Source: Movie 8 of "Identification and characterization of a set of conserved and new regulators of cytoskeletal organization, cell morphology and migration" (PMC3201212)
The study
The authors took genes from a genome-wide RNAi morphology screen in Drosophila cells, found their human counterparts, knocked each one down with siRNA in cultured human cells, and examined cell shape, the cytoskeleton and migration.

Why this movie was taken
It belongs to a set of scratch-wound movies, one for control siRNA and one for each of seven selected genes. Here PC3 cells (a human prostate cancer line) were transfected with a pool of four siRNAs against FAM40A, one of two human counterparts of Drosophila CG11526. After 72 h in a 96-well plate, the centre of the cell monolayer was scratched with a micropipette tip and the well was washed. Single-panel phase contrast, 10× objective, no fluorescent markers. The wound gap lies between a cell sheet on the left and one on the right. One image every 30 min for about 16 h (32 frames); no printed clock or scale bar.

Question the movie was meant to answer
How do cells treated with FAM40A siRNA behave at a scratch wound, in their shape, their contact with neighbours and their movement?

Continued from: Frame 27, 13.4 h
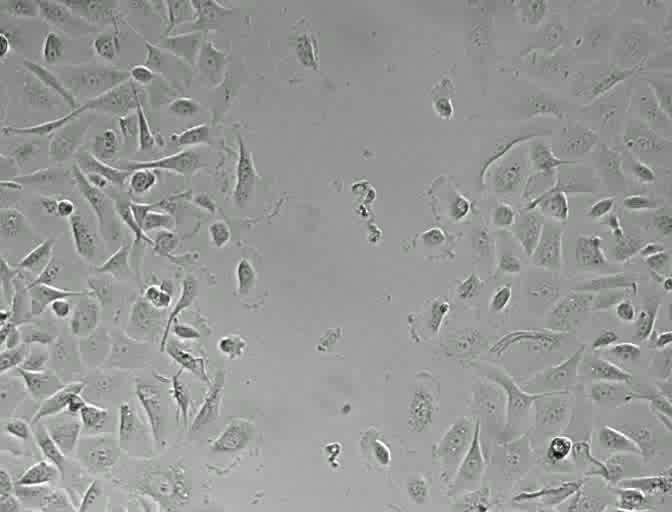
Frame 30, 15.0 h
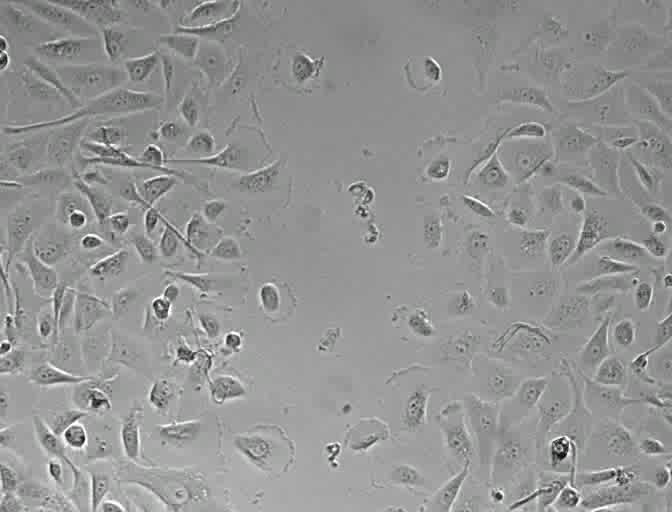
Several leaders are now turning repeated polarisation into net gain, especially on the left. The upper edge cell swings its body toward the gap behind a broad rim, while a spindle cell behind it advances, still stretched by a long rear tail. The former wedge-shaped cell flattens, then re-forms as an oval farther out. The low-left leader spreads, narrows its lamella and spreads again as its body advances, consistent with actin protrusion alternating with myosin II traction. The high-left leader gains nothing: its lamella stays mainly on its sheet-facing and lower sides, and the crumpled mass on its gapward side is probably the remnant it still carries rather than a ruffled front.

On the right, the mid-margin leader edges forward, and the uppermost one climbs while turning its crescent lamella gapward. The granular cell regrows its broad lamella, then mostly loses it, its nucleus stationary. The blebbing left-edge cell flattens with a ragged rim at 14.5 h, then rounds again by 15.0 h, so it is still changing shape actively.

A spindle cell attached to the cord withdraws its lower tail into a wedge, and the cord bends with it, so cells are moving it. Far behind the left front, one rounded cell becomes a touching pair by 14.5 h, probably dividing, though the field edge cuts it off. The wound remains open.

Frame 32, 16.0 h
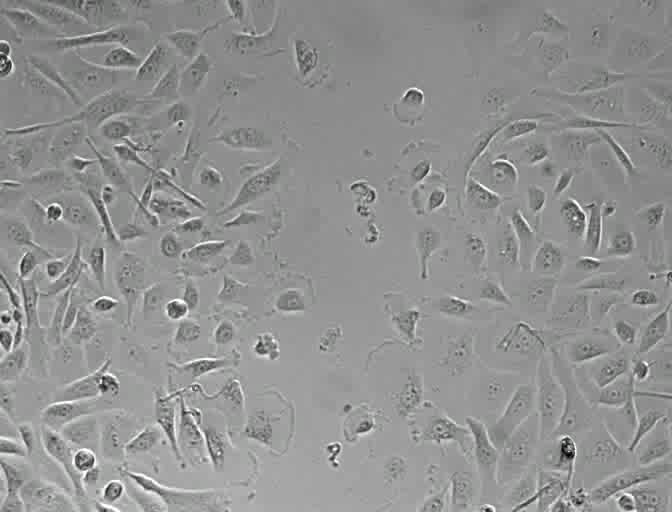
Front cells are still gaining ground by individual cycles of traction and rear release. On the left, the trailing spindle cell loses its long tail and becomes a compact oval nearer the gap, probably as myosin II tension outcompetes its rear adhesions. The former wedge-shaped cell flattens, then moves its body forward behind a broad lamella. The low-left leader instead narrows beneath its arched lamella and shifts mainly up the margin.

On the right, a mid-margin cell crawls steadily gapward to join the leader, so their new pairing is contact, not division. The uppermost leader reverses its climb and rounds while moving gapward.

The compact left-edge cell that has blebbed on and off since 10.8 h is now covered in blebs. It has crawled about two cell diameters and flattened once in that time, so contractile, non-lethal blebbing explains the earlier phase; the final, whole-surface blebbing could still be the start of death. The cord now carries a slack loop between elongated cells, as loose debris would.

After about 16 h the wound remains open, with roughly 40-50% of the starting cell-free area left: FAM40A siRNA-treated cells can protrude and crawl, but their contacts and direction change repeatedly. This movie alone cannot assign that behaviour to the knockdown.

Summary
PC3 cells close this wound by individual crawling. Actin, probably Arp2/3-driven, pushes out a lamella, adhesions grip, and myosin II pulls the body forward and releases the rear; those molecular steps are inferred from shape. At 0–0.5 h, lamellae bulged while nuclei barely moved. By 2.1 h bodies followed, and seemingly continuous rims separated into individual cells. From 5.7 h several leaders adopted a broad lamella with a crosswise body behind it. They then advanced in cycles: stretching (7.2 h), rear release (7.7 h), protrusion collapse and regrowth (7.7–8.8 h), and steering along the margin (10.3–11.9 h). From 13.4 to 16.0 h more cells gained ground, although the high-left leader stopped advancing after 12.4 h.

The cell-free area fell by about a quarter by 7.2 h, a third by 10.3 h and a half or slightly more by 16.0 h. Front cells also handled debris: one drew in a scratch remnant (3.1–4.1 h), one hauled back a remnant that had not moved for 7 h (7.7–9.3 h), and several carried a strand that probably settled from the medium at 7.2 h.

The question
The movie answers this partly. FAM40A siRNA-treated cells remain motile and can polarise. Their shapes vary from compact or spindle-like to very flat, and many leaders become fans (5.7, 11.9, 16.0 h). Neighbour contacts are loose and changeable: front cells separate from the sheet by 2.1 h, yet a right mid-margin cell joins a leader by 16.0 h. Movement is individual, with frequent turning and protrusion that often brings no body advance (8.8 h), but it substantially narrows the gap.

The control siRNA movie of the same set also shows individual crawling, fan-shaped leaders, compact cells and loose contacts, so none of these is by itself a knockdown effect. Its gap kept pace until about 10 h and ended with roughly 30–37% of its starting area, against 40–50% here. That is one wound each, with different geometry, so it is only compatible with the slight slowing of PC3 migration reported after FAM40A depletion (PMC6276190). Replicate wounds, a measure of knockdown and separately tested siRNAs are needed.

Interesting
1. Leaders repeatedly form keratocyte-like fans with crosswise bodies (5.7, 11.9, 16.0 h). Control cells do this too, so it is probably a PC3 habit; STRIPAK loss might still change how often or how long a fan lasts. Compare fan frequency and lifetime in control, knockdown and siRNA-resistant rescue cells, with myosin light chain imaging and mild ROCK inhibition.

2. The right granular cell repeatedly loses and regrows a broad lamella, often with little nuclear movement (7.7–8.8, 10.3–11.4, 12.4–13.4, 15.0 h). Its adhesions may mature too weakly for sustained traction. The cycling is fairly certain; the mechanism is a guess. Image paxillin and actin together with traction-force microscopy.

3. Compact and very flat cells coexist from 0.0 h, as they do in the control, and one compact edge cell blebs on and off from 10.8 to 16.0 h while crawling. FAM40A depletion is reported to reduce spreading and increase blebbing and myosin light chain phosphorylation in cancer cells (PMC6276190), so contractile blebbing is plausible, but a single cell proves nothing and its last state may be dying. Count compact and blebbing cells in replicate control and knockdown wounds, with a death marker and FAM40A staining.

